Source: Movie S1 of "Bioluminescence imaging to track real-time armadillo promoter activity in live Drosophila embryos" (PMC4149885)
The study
The authors build a luciferase reporter for Drosophila and use a low-light microscope to follow the activity of the armadillo (arm, fly β-catenin) promoter in live embryos, with and without drugs that affect Wnt signalling.

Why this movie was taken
It is the untreated, normal-development recording. Transgenic arm::ELuc embryos, soaked in D-luciferin and covered with silicon oil, were filmed from the fertilized egg onward. Top: bright field. Bottom: bioluminescence from ELuc, reporting arm promoter activity, in rainbow pseudocolour from violet (360, low) to white (6500, high). Left and right columns are two views with anterior to the left, apparently lateral (left) and dorsal (right); this assignment is inferred from the figures. Each bioluminescence exposure is 4.5 min, one every 5 min. The printed clock is hours:minutes; the left column turns black before the right one ends. Scale bar 100 µm. 60× objective.

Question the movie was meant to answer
Where and when is the arm promoter active during embryogenesis, and how does the signal relate to the changing form of the embryo?

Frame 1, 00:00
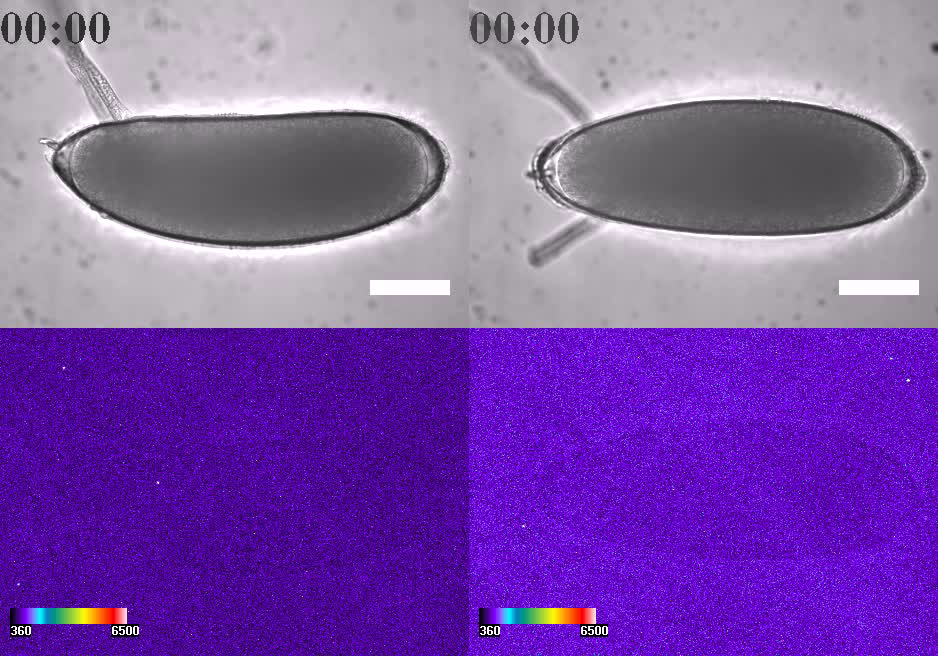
This is a fly egg at the very start of development, when nuclei normally divide in a shared, yolk-filled cytoplasm before membranes enclose them as a surface epithelium that then gastrulates. The eggshell is still on: paired dorsal appendages and the micropyle mark the anterior end. Inside, dense yolk darkens the centre, with a thin, paler rim of cytoplasm around it. No cell boundaries, furrows or pole cells can be seen, and clear spaces separate the egg surface from its envelope at both poles, all of which fits a pre-blastoderm stage.

Armadillo, the fly β-catenin, links E-cadherin to actin at adherens junctions and also carries the Wingless (Wnt) signal into the nucleus. Here its promoter drives ELuc, which emits light using luciferin, ATP and oxygen. The light therefore reports accumulated enzyme, lagging transcription, rather than Armadillo protein or Wnt signalling itself.

The embryo emits nothing above background; in the dorsal view it is even faintly darker than its surroundings. Mothers are known to load arm mRNA into eggs, but any ELuc supplied this way is below detection here. The zygotic genome is probably still largely silent, although slow luciferin entry through the shell could also keep the egg dark.

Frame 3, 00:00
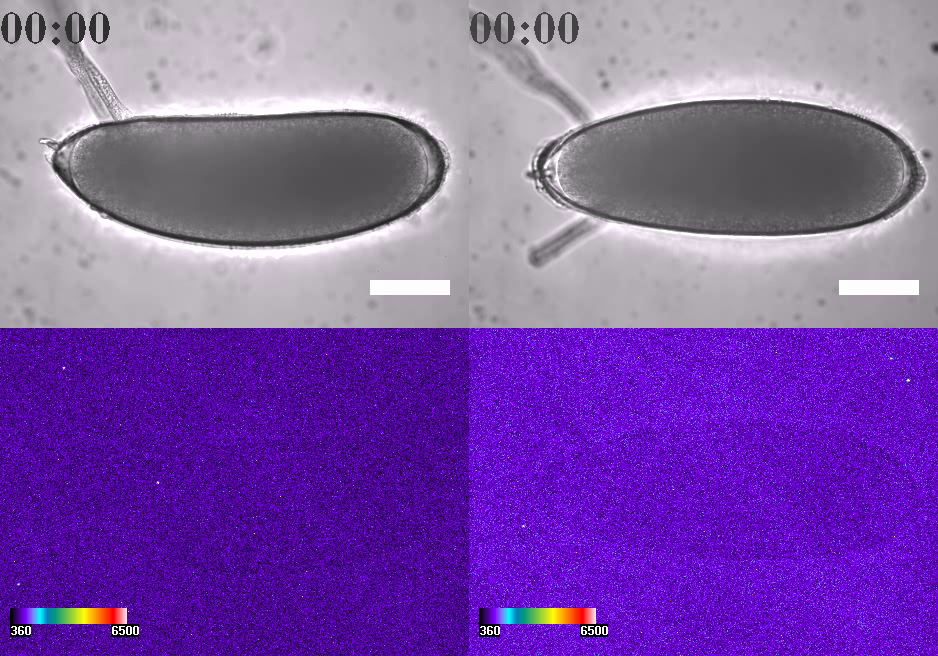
The embryo has not visibly changed, and since the clock still reads 00:00 no measurable developmental time has passed. The yolk mass, the thin paler cytoplasmic rim and the fluid-filled gaps at both poles keep the same outline, with no pole cells, furrows or cell boundaries in either view.

The arm::ELuc reporter also remains undetectable: the differences in the bioluminescence panels are grainy, spread across embryo and surroundings alike, and so are detector noise rather than enzyme. The dorsal-view embryo still looks slightly darker than the medium, probably because the yolky egg blocks some stray background light. This pair therefore serves as the zero-time baseline. It cannot tell a silent arm promoter from ELuc that is too scarce, or too poorly supplied with luciferin, to be seen.

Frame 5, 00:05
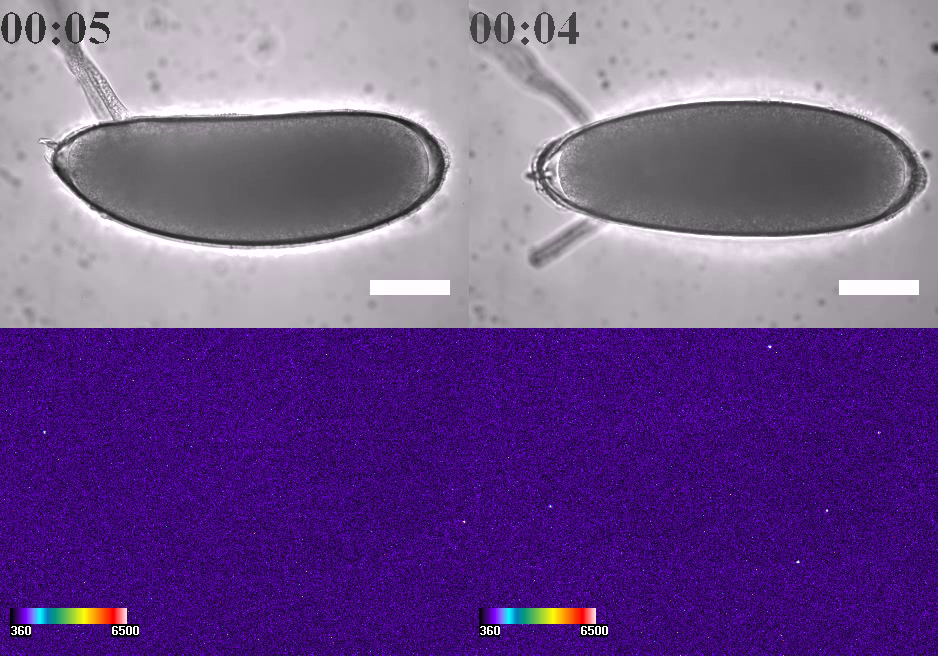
The embryo stays an early, apparently undivided egg, as expected over five minutes, since early syncytial nuclear cycles are known to take roughly eight to ten minutes each. Any nuclei dividing deep in the yolk would be hidden here. In the lateral view the anterior cytoplasm now sits closer to the envelope, narrowing the fluid-filled gap, while the posterior gap remains. The dorsal-view egg keeps both gaps. Cortical actomyosin contraction and relaxation are known to shift early fly cytoplasm this way, but one small displacement could also be slight settling inside the envelope, so it needs later frames to confirm it.

The arm::ELuc reporter is still undetectable in both views. The drop in the dorsal panel is not falling promoter activity: it affects the medium as much as the embryo, and the egg's dark silhouette fades with it. This supports the earlier idea that the egg was blocking stray light, most of which has now decayed.

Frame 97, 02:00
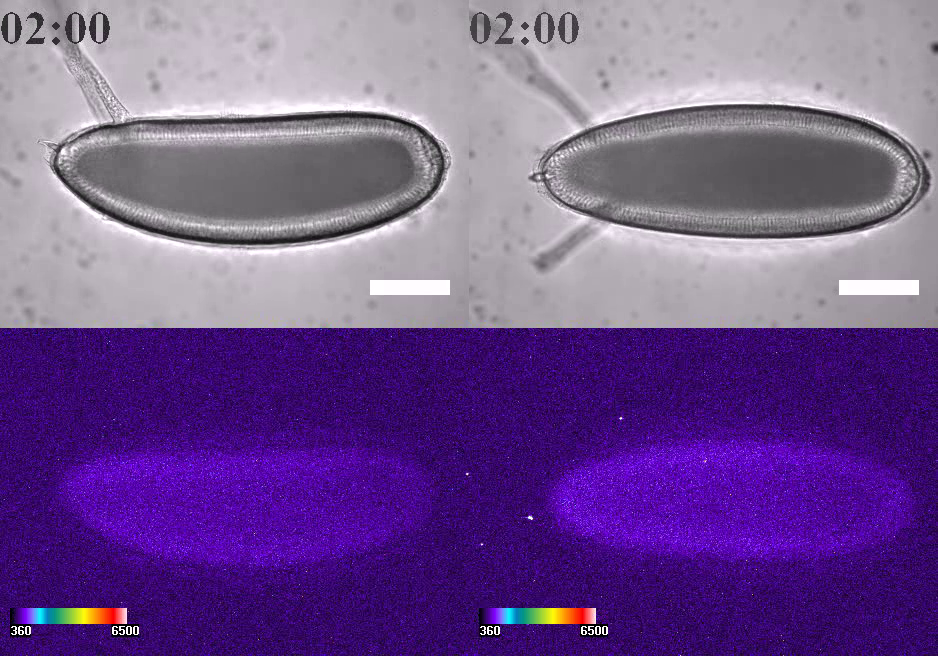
The embryo has turned its shared cytoplasm into an epithelium. Small pale swellings appear along the cortex by about 00:45, probably nuclei and their cytoplasm reaching the surface. A regular, yolk-free rim forms by 01:20, then deepens and becomes finely striped by 02:00. The stripes are the lateral borders of tall columnar cells, so cellularization is nearly or fully complete. In flies generally, membrane grows inward between nuclei during the long interphase of cycle 14, and Armadillo helps build the first E-cadherin junctions. No gastrulation furrow is visible yet.

The arm::ELuc reporter emerges at the same time: barely detectable at 01:20, clear in both views by 01:40, and roughly twice as strong in both by 02:00. This fits zygotic arm transcription, though luciferin entry or translation of maternal ELuc mRNA could contribute. Stronger light at the rim and anterior fits ELuc in the new cells, with yolk perhaps absorbing light from elsewhere.

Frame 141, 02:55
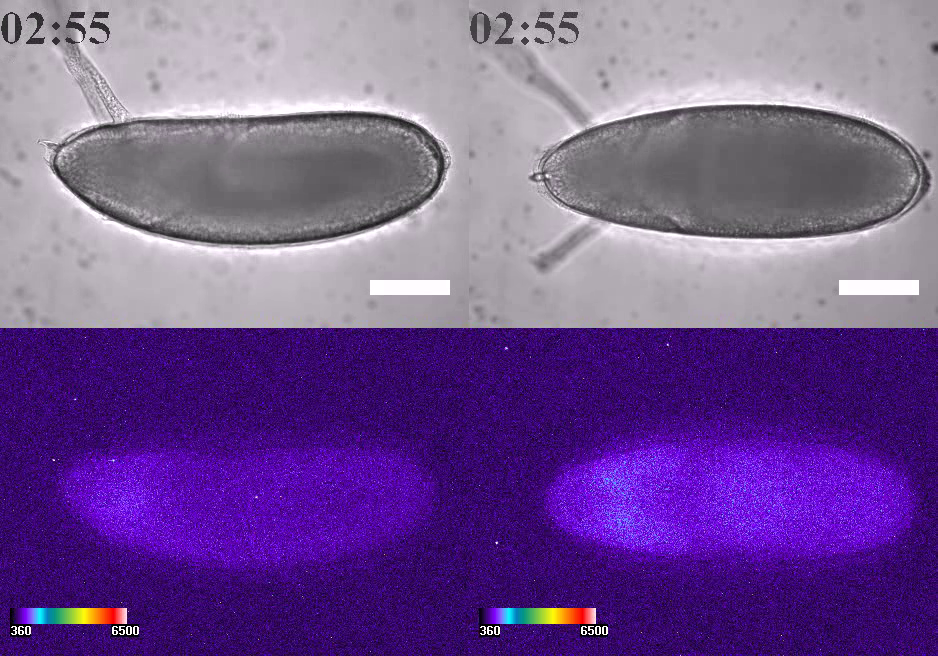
The embryo has gastrulated and is now extending its germ band. A notch cuts into the columnar epithelium about a third of the way back by 02:10, marking the cephalic furrow. The dorsal epithelium buckles by 02:20, and the regular yolk-free rim then gives way to a thinner, granular one. A curved tissue front moves forward inside the back, consistent with the germ band carrying the posterior midgut pocket over the dorsal side. In flies generally, polarized myosin and junction remodelling intercalate the cells, with Armadillo-linked E-cadherin transmitting the force.

The arm::ELuc signal rises and becomes patterned, then passes its peak. The dorsal view gains a head patch by 02:25 and a mid-dorsal patch by 02:35; by 02:45 a dim gap separates them, and a head band ahead of the furrow strengthens in both views. Light is highest at about 02:45 in the lateral view and 02:50 in the dorsal view. By 02:55 the lateral trunk has already lost about a third of its light and the dorsal trunk about an eighth, so the head band now stands out mainly because the trunk is fading. The posterior rise could reflect ELuc-bearing tissue arriving and displacing light-absorbing yolk, or more light per cell. The head band could reflect higher promoter activity, or simply folded, thicker tissue.

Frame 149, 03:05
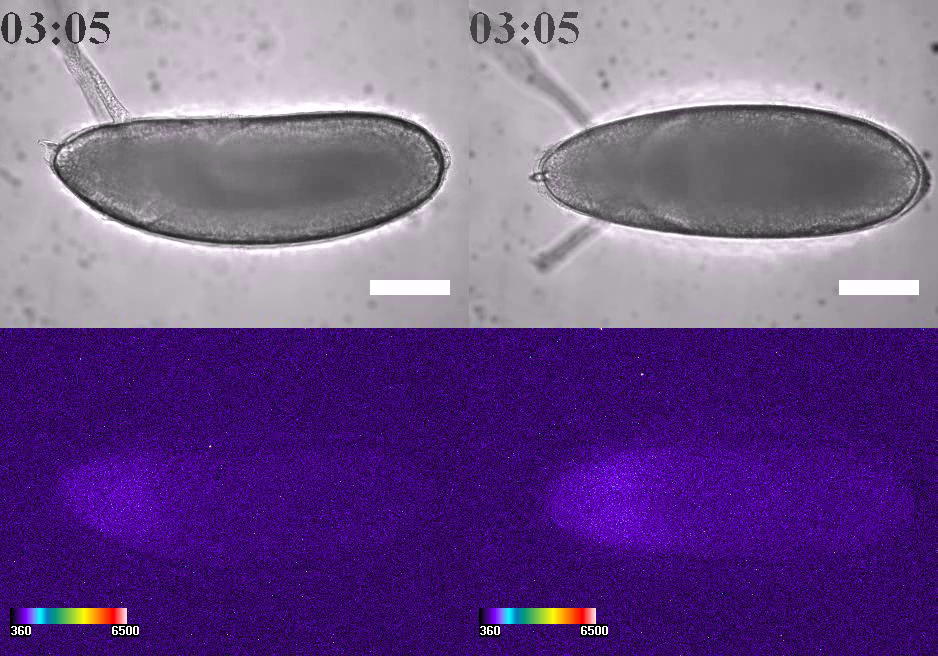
The embryo is still extending its germ band, yet its light output collapses. The tissue front under the back edges only slightly toward the head, and the head-trunk furrow persists. In the trunk and germ band, arm::ELuc light falls three- to fourfold in ten minutes, and the second five minutes take a bigger share (56–58%) than the first (33–41%). The head only halves, keeping a glow that ends fairly sharply near the furrow. The surrounding medium stays about as bright, so this is not a loss of detector sensitivity.

A shut-off promoter alone is an unlikely cause. An enzyme lost at a fixed rate fades by a constant share rather than faster and faster, and in a fungus kept at 25 °C firefly luciferase lasts with a half-time near 8 h, or about 25 min with a degradation tag (PMC3877077). A growing shortage of oxygen, ATP or luciferin, or actively triggered ELuc loss, fits better, with the head retaining more enzyme or better supply. The intact-looking tissue argues against death.

The same out-of-focus specks lie behind both embryos, and 4.5-min exposures leave no time to alternate between two, so these are almost certainly two separate runs. Their matching collapse therefore points to developmental stage or time since luciferin loading, rather than one shared disturbance.

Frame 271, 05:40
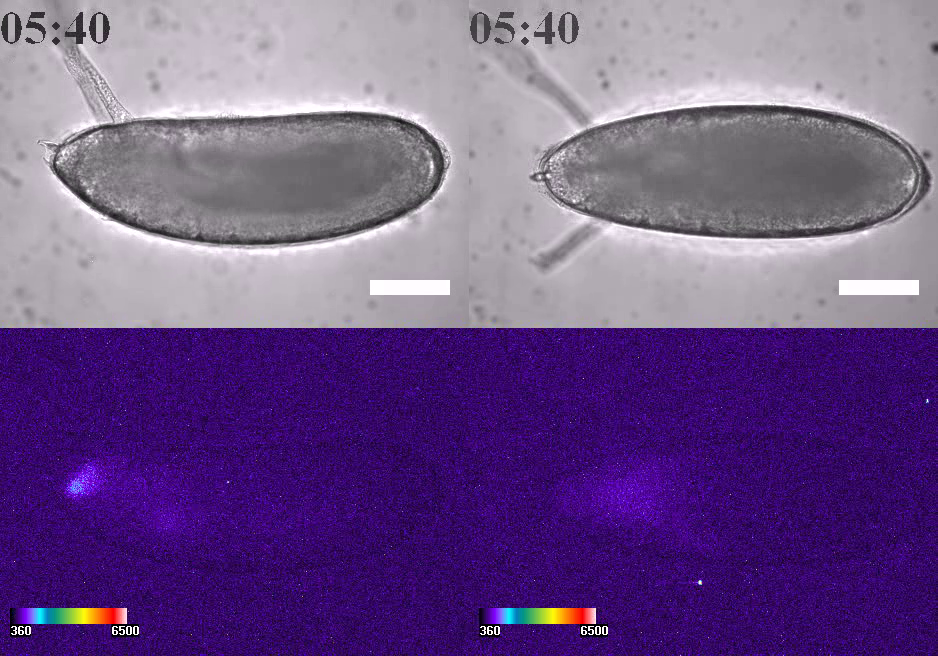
The embryo has moved from fast germ-band extension into the extended germ-band stage, probably around stage 10–11. The head-trunk furrow fades, the tissue under the back still reaches toward the head, with no clear retraction, and small indentations appear along the thickened outer tissue from about 04:20. These are probably early segmental grooves.

The arm::ELuc signal keeps falling until about 03:55, with the trunk reaching background by about 03:25, and then returns almost only in the head. In the lateral view a focus at the anterior tip appears by 04:20, strengthens until about 05:00 and stays in place, and a weaker patch emerges farther back and ventrally. The dorsal view regains a broader head patch that widens rearward, while the trunk stays near background. Renewed regional arm transcription is the simplest explanation, perhaps in the forming anterior gut, brain or mouthparts, though folded tissue or better luciferin access could also concentrate light.

A return confined to the head argues against a supply limit that simply came and went across the whole embryo. The trunk's fall nevertheless sped up as it went, which simple ELuc decay after transcription stopped would not do, so supply and promoter changes both remain possible.

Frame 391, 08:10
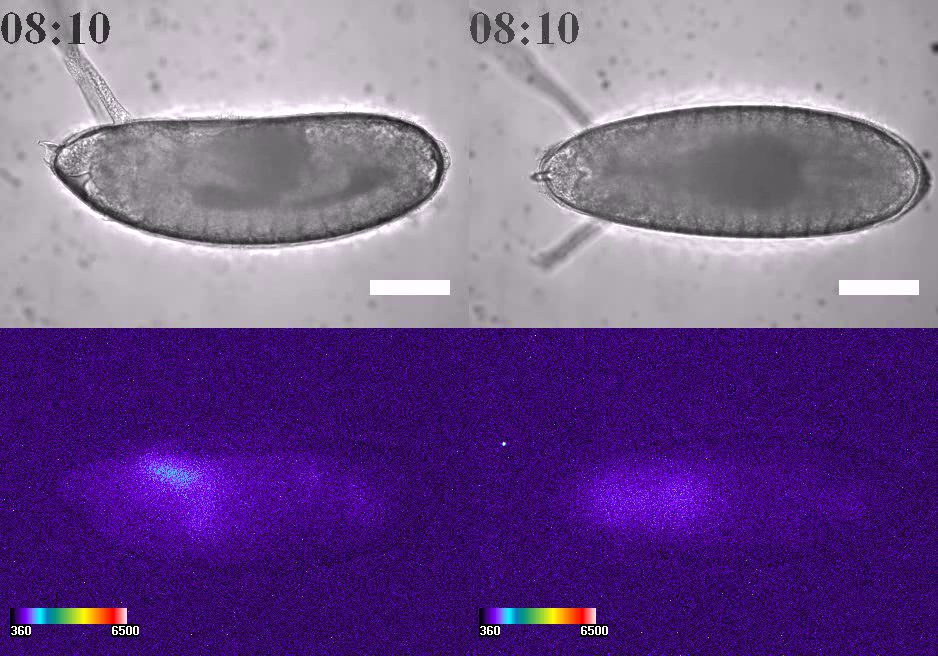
The embryo retracts its germ band and begins to reshape its head. The tissue folded under the back withdraws toward the posterior end between about 06:05 and 06:55. Yolk then gathers in the middle with a rearward ventral arm, probably as the midgut grows around it, while regular segmental grooves sharpen along the trunk. By 08:10 the head has pulled away from the anterior envelope, suggesting early head involution, around stage 13–14. In flies generally, the amnioserosa helps drive retraction.

The arm::ELuc focus leaves the anterior tip. It sits at 6% of the embryo's length until about 05:50, starts rearward while dimming, and reaches 10% by 06:40, 17% by 07:40 and 29% by 08:10, just ahead of the yolk on the dorsal side. Its last half hour runs at about 2 µm per minute, with little change in brightness from 07:20 to 08:00, so labelled tissue is probably moving rather than a new site lighting up. The anterior midgut primordium is a good candidate, since in flies generally the two midgut primordia migrate to the middle of the embryo and fuse there (PMC5843246); foregut or brain remain possible. By 08:10 a limb extends ventrally and faint patches return in the posterior trunk. The signal's abrupt drop at the yolk may partly be yolk absorption.

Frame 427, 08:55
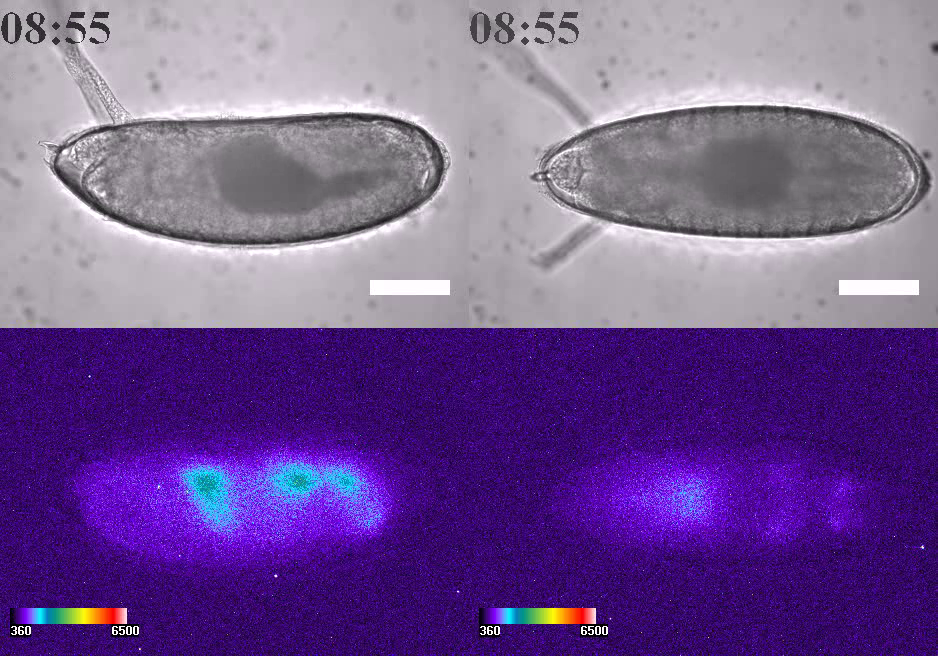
The embryo is enclosing its yolk in the midgut while the head keeps moving inward, probably stage 14. The yolk arm shrinks, leaving a rounded central mass with a tapering rear tail by 08:55, as expected when midgut tissue joins around it. The head pulls farther from the anterior envelope.

The arm::ELuc signal rises steadily, and in the lateral view the posterior trunk climbs roughly eightfold in these 45 minutes. The anterior focus keeps moving rearward and becomes a steep band against the yolk's front edge, about 40% of the way along the body, which fits anterior midgut better than brain. Two dorsal posterior foci strengthen and join into an arc bending toward the tail. Weaker paired patches appear in the dorsal view. New arm transcription in midgut and hindgut is a good candidate, with visceral muscle or Malpighian tubules possible; yolk shading could split midline light into pairs. The whole body also brightens, so better luciferin or oxygen supply may contribute, but it cannot easily explain the foci.

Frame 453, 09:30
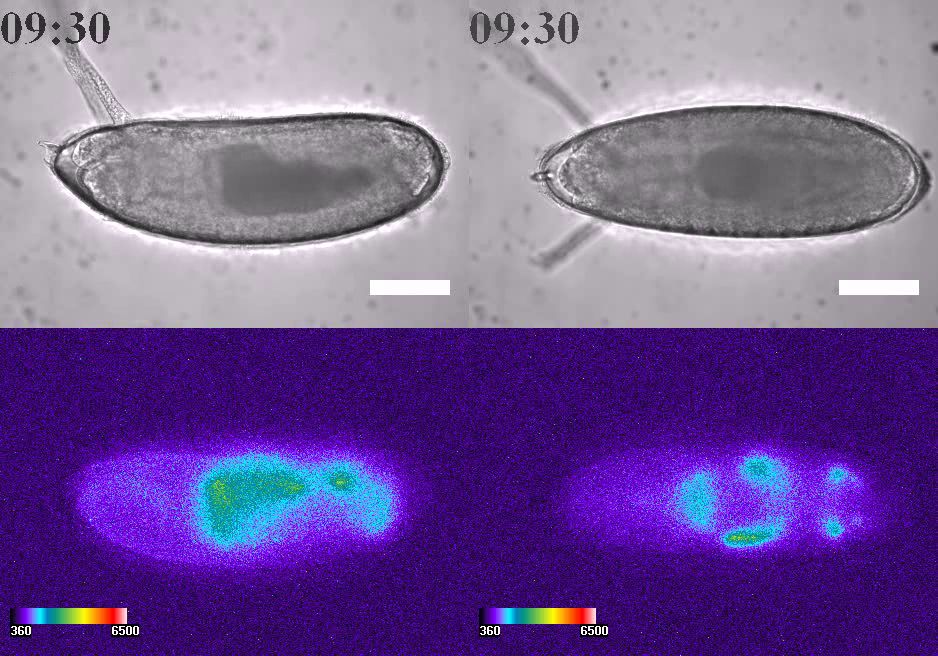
The embryo is probably completing its midgut around the yolk (about stage 14–15), and gut-associated tissue is where arm::ELuc rises most. In the lateral view the yolk squares off in front and its rear tail thickens. The separate dorsal foci merge by about 09:20 into a broad sheet over the front and upper yolk, still joined to the arc bending toward the tail. In the dorsal view, an anterior band and two flanking patches frame a dimmer centre, with one flank strengthening earlier and more strongly.

This fits midgut sheets enclosing the yolk along its sides, with the dim middle being either a dorsal wall still incomplete or a wall seen face-on. Visceral muscle could also contribute. The paired posterior foci, with fainter satellites, may be hindgut or Malpighian tubules. In the lateral view the head brightens too, by about 40% against 70% for the gut region, so better luciferin supply or scattered gut light may add to regional arm transcription.

Correction: yolk shading now seems a weak explanation for the pairs, because the posterior ones lie behind the main yolk mass and sharpen as discrete foci.

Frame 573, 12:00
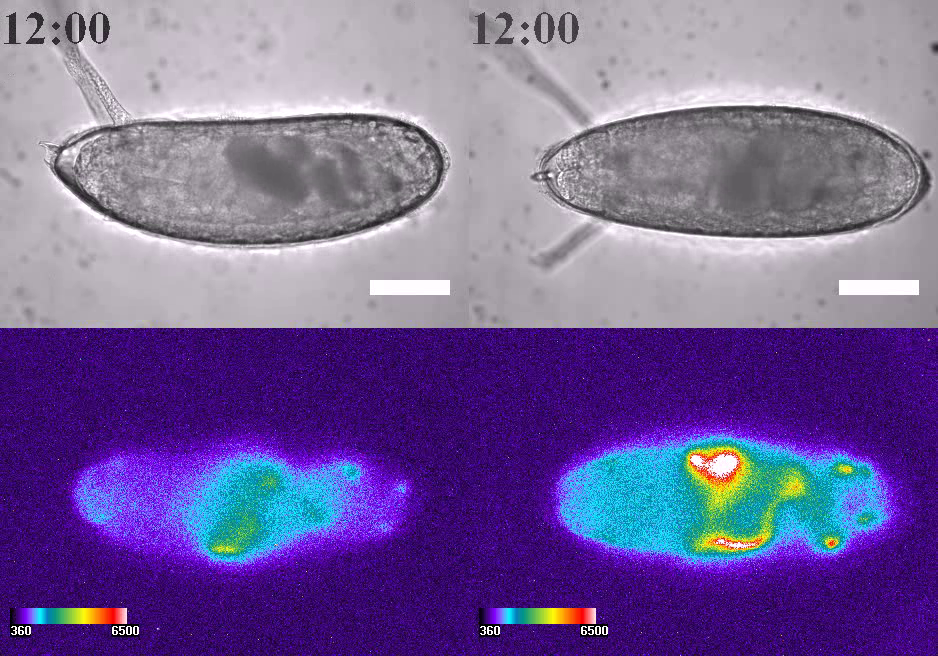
The embryo divides its yolk-filled midgut into chambers and then begins to coil it, placing this around stages 15–16. In the lateral view pale clefts cut the yolk into lobes between about 10:00 and 10:20, and by 12:00 these lie obliquely. The dorsal-view embryo does the same some 40 minutes later: clefts cross its yolk by 10:45–11:00, lobes are distinct by 11:30, and by 12:00 they too are tilting. In flies generally, visceral muscle makes three midgut constrictions, patterned partly by Wingless and Dpp.

In the dorsal view, arm::ELuc light encircles the yolk by 09:55, as a gut wall seen edge-on would. Its two front flanks then brighten beyond the display range, and one splits in two by 12:00, possibly budding gastric caeca. The rear arc bends into an S-shaped path, probably a gut loop. Paired posterior foci persist; Malpighian tubules or gonads are possible.

The two embryos, filmed in separate runs, were within about five minutes of each other at gastrulation, so the dorsal-view one is developing more slowly rather than simply being younger. Their light diverges as well: the lateral signal fades after about 10:45 while the dorsal signal stays high. The dorsal head brightens by about 70% between 10:20 and 10:45, so substrate or oxygen supply, or scatter from the flanks, may again contribute alongside promoter activity.

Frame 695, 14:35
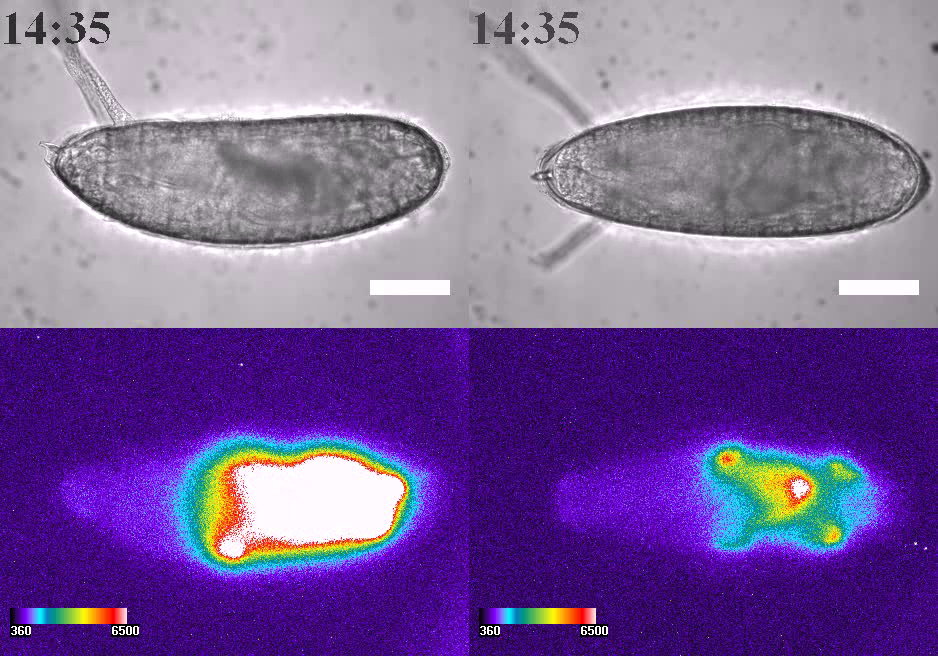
The embryo coils its midgut into a narrow tube, probably stage 16 moving into 17, and starts to move. In the lateral view the yolk lobes merge into a slanting, bent band; in the dorsal view the lobes already formed break into slanted loops. Irregular jumps of the head tissue between successive images begin at about 12:05 in the lateral embryo and 12:35 in the dorsal one, and are almost continuous in the lateral embryo by 13:30. They are probably the first body-wall muscle contractions, which in flies begin as isolated twitches (PMC10713690).

In the lateral embryo, arm::ELuc light dips by 13:15, about fourfold in the head within 25 minutes. It then surges within 25 minutes from a midgut or hindgut loop and the posterior foci, and by 14:35 these merge beyond the display range, hiding individual organs. The dorsal embryo loses its head light only after about 13:30, keeping a central gut-loop focus as its front flanks shrink. It may be following the same programme about an hour behind.

Strong gut transcription could drive the surge, but its speed suggests a supply change too, perhaps luciferin uptake by gut or Malpighian tubules, or movement stirring the body fluid. Maturing cuticle might restrict supply to the head. No air-filled tracheae are evident, so tracheal oxygen delivery is unsupported as the cause.

